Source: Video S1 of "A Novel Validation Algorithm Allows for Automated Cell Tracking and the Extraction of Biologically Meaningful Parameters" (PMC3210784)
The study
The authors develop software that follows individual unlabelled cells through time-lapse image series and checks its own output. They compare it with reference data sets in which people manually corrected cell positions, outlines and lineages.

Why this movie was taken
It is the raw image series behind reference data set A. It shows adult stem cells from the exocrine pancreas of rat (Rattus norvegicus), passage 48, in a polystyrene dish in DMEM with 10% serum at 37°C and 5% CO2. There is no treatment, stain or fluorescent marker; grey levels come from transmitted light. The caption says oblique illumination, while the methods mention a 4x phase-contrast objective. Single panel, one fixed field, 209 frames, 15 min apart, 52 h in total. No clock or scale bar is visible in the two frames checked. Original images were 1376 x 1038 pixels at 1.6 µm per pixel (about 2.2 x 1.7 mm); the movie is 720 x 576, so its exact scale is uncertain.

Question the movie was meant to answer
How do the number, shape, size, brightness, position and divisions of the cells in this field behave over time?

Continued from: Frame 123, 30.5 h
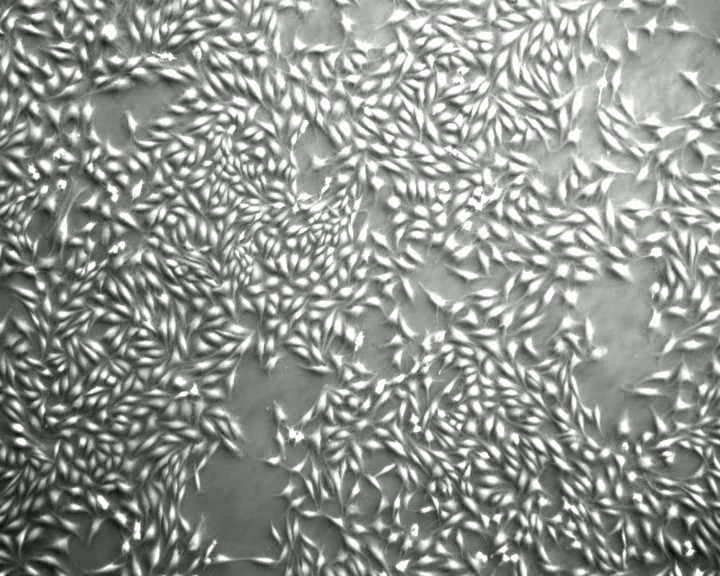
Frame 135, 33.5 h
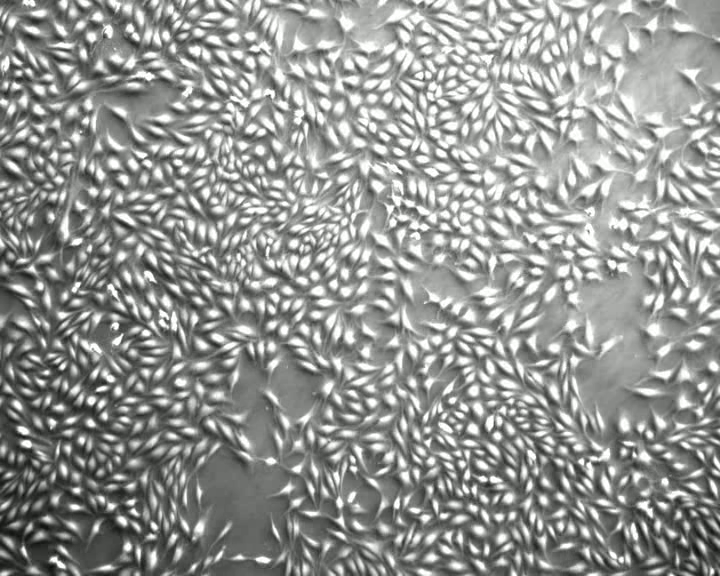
Mitosis leaves the lower-right region and moves to the upper border of the right-hand bare dish. Along the lower border of that bare dish, many cells are round or paired at 31.0 to 31.5 h. Most have flattened among their neighbours by 32.5 h, supporting another burst of division. The cells above are still spread at 32.0 h, round up by 32.5 h, and lie as clusters of compact bodies at 33.0 to 33.5 h, probably new daughters. In the pocket to their left, one cell is round at 32.5 h, two adjoining bodies at 33.0 h and a spiky, respreading chain at 33.5 h.

Open dish is now being used up: the central gap has largely filled with cells, and cells stretch across the lower bare area, beginning to divide it. Crawling into free space probably adds to proliferation here, whereas the right-hand bare dish persists. Continued rounding within crowded groups shows that density has not yet stopped the cycle. The large fibrous cell at left remains elongated and undivided, which is compatible with cycle exit but does not prove it.

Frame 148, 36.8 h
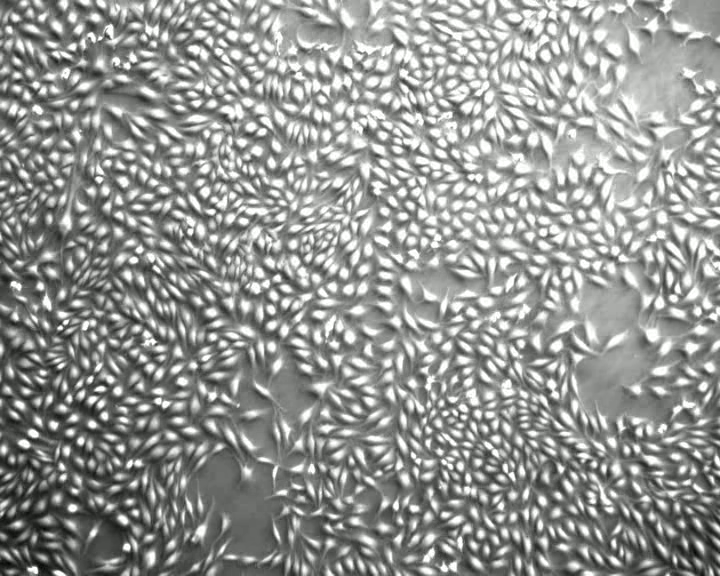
The population is still proliferating at high density, and its colonies are merging into a nearly continuous sheet of short, oval cells. Beside the large fibrous cell, several neighbours round at 34.5 h, form a cluster of bright bodies at 35.0 h and have mostly flattened by 35.8 h, while new pairs appear lower down by 36.2 h. In the dense lower-right colony, a row of bright bodies at 34.0 h flattens by 35.0 h into small, tightly packed cells. Mitotic rounding and readhesion therefore still take about an hour, so crowding has not visibly blocked either.

Free dish shrinks by division and probably by crawling. Compact cells on the right border of the lower bare area at 35.8 h become small, spiky, spreading cells by 36.8 h, probably daughters. Cells also reach across the right-hand bare dish from both sides, almost splitting it, so it no longer simply persists. The fibrous cell keeps its shape and place, undivided, which modestly strengthens the case for cycle exit.

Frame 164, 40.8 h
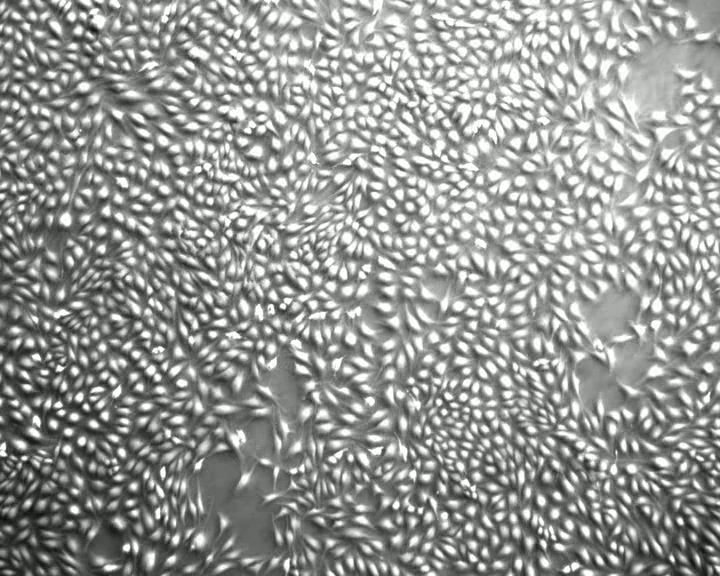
The population is still dividing as it closes into a near-confluent sheet, now through small, scattered groups of mitoses. In the lower-left colony, two adjoining bright bodies at 39.5 h become a compact quartet by 40.0 h, still side by side but less bright at 40.8 h. Probably two neighbours divided almost together, and their daughters have little free dish on which to elongate. Fresh rounding in a row above the lower bare area and at its border by 40.8 h shows that contact has not yet stopped mitotic entry, although cells that have paused would not stand out here.

Open dish is lost from its margins. The gap at the upper edge fills by about 38.8 h, the central gap nearly closes, and cells bridging the right-hand bare area divide it into small pockets. Division probably supplies cells while crawling carries them inward. The large fibrous cell keeps its place undivided, but neighbours increasingly crowd its thin, stretched part. I see no clear death.

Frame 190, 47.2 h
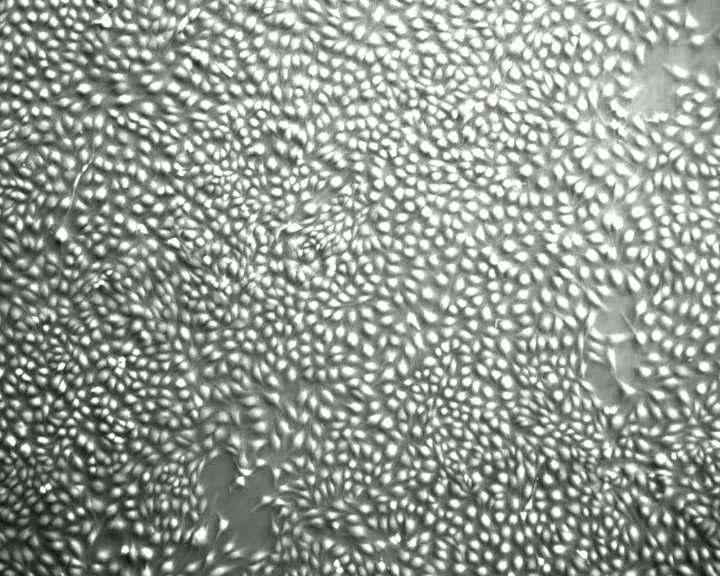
The population is closing into a confluent sheet, and its growth is slowing. Cell number rises by only about 13% between 40.8 and 47.2 h, which would be a doubling time of some 35 h against roughly 12 to 13 h during the first day. Mitotic entry also looks sparser: at 40.8 to 41.8 h bright, rounded or paired cells are scattered widely; by 44.0 to 47.2 h fewer stand out in the centre and right, where most cells are evenly spaced ovals rather than spindles. Contact inhibition or depleted growth factors could be lengthening the cycle or letting some cells leave it; this movie cannot tell these apart.

The cycle has not stopped everywhere. In the lower-left colony many small, compact bodies appear by 46.2 to 47.2 h, some paired and probably new daughters held small by crowding. In the central cluster, outlines seem to overlap, so some cells may be wedging over their neighbours.

Cells close the narrow upper arm of the lower bare area by about 44.0 h, probably by crawling as well as division. The right-hand pockets lose about half their open area, although taut cells spanning them leave some dish open beneath; the lower pocket shrinks more slowly. The large fibrous cell is squeezed to a thin strand, apparently undivided. I see no clear death.

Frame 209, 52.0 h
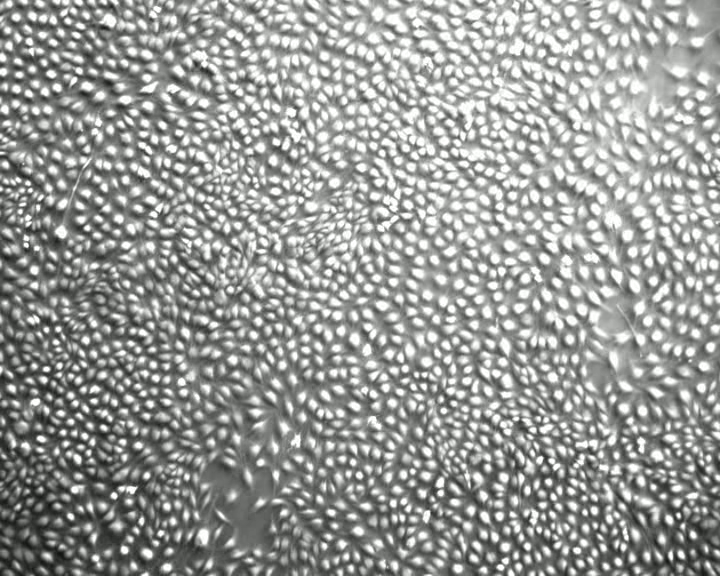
The population ends the movie still dividing, but slowly, in a nearly confluent sheet. Cell number rises by only about 4 to 5% from 47.2 h to the end, roughly half the hourly gain seen up to 46 h, though tightly packed small cells are easily undercounted. At about 50.5 to 52.0 h compact bright cells, some paired, appear again just right of the central cluster and in the lower-right colony, where they were few at 47.2 h. They are probably mitotic cells or new daughters, so crowding has slowed the cycle without stopping it everywhere; for the latest of them the movie ends before their fate shows.

In the lower-left colony the burst fades: bright pairs at 47.2 to 48.8 h merge into the mosaic of small ovals, and only scattered ones follow. Its daughters stay short, probably because packed neighbours leave little dish for spreading.

Cells advance into the lower bare area from above and largely cover the lower pocket of the right-hand one, but small gaps remain. The fibrous cell persists as a strand with a bright body at one end, apparently undivided, consistent with cycle exit. I see no clear death, so gain by division appears to dominate.

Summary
These adult pancreatic stem cells adhere, crawl, round up, divide and respread, turning sparse groups into a nearly confluent sheet. At 0.0 h most are spindles or three-cornered cells with much free dish between them. By 13.2 h daughters have filled the groups, and by 22.8 h colonies are joining. Division repeatedly takes about an hour to an hour and a half from rounding to two respread daughters, as in a cell beside the right-hand bare dish at 21.5 to 22.8 h. Rounding probably reflects loss of adhesions and a stiffer actomyosin cortex, and respreading their reversal. Mitoses often come in local bursts (lower-left colony at 11.0 and about 24 h; central cluster at 28 h).

From about 30 h cells divide and probably crawl into the remaining gaps. As neighbours limit spreading, spindles become short ovals by 36.8 to 52.0 h. Growth slows as the dish fills: numbers double about every 12 to 13 h in the first day, but rise only 4 to 5% after 47.2 h. Bright pairs are still seen at 50.5 to 52.0 h, so crowding changes shape and slows the increase without stopping the cycle.

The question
The movie answers this largely. Cell number rises about eightfold, from roughly 280 to 2,300. The doubling time lengthens from about 12 to 13 h (first day) to about 20 h (24 to 40 h) and 35 h or more after 40 h; starting counts are uncertain by some 15%, and late ones are probably slightly low. Cells change from long spindles (0.0, 13.2 h) to short, evenly spaced ovals (52.0 h), and their visible area falls. Brightness rises briefly when they round, because thicker cells refract more light. Positions shift slowly, and free dish falls from over half the field to a few per cent or less. Divisions are clear for isolated cells (6.8 to 8.0, 11.0 to 13.0, 15.2 to 17.2, 21.2 to 22.8 h). Exact counts, crowded lineages, cell volume and rare deaths or losses need tracking at full resolution, so slower growth could reflect longer cycles, cells leaving the cycle or unseen loss.

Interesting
1. Neighbours often divide close together, as two adjacent cells do at 7.5 to 8.0 h. They may be sister families with similar cycle lengths, or share local signals. Human bone marrow stromal colonies also divide more synchronously than independent cells would (PMC13473582). I am fairly sure of the clustering, not of its cause. Compare division times of tracked relatives with those of unrelated neighbours; a FUCCI cycle reporter would help.

2. Patches of the central cluster hold unusually small cells at 30.5 h, and small cells, some apparently overlapping, still occupy that region at 52.0 h. This could be a heritable clonal trait, rapid division without matching growth, or crowding. I am moderately sure of the pattern; its lineage is uncertain. Isolate and replate these cells at low density, then measure volume and cycle length.

3. A long, thin cell at left can be followed from 0.0 h at intervals of three hours or less. Its body shuttles along one track, becomes large and fibrous by about 26 h, and ends as a strand, never seen to round or divide while the population grew about eightfold. It may be senescent or differentiated; cycle exit is probable, its identity unknown. Test EdU uptake, p21, senescence-associated β-galactosidase and smooth-muscle actin.

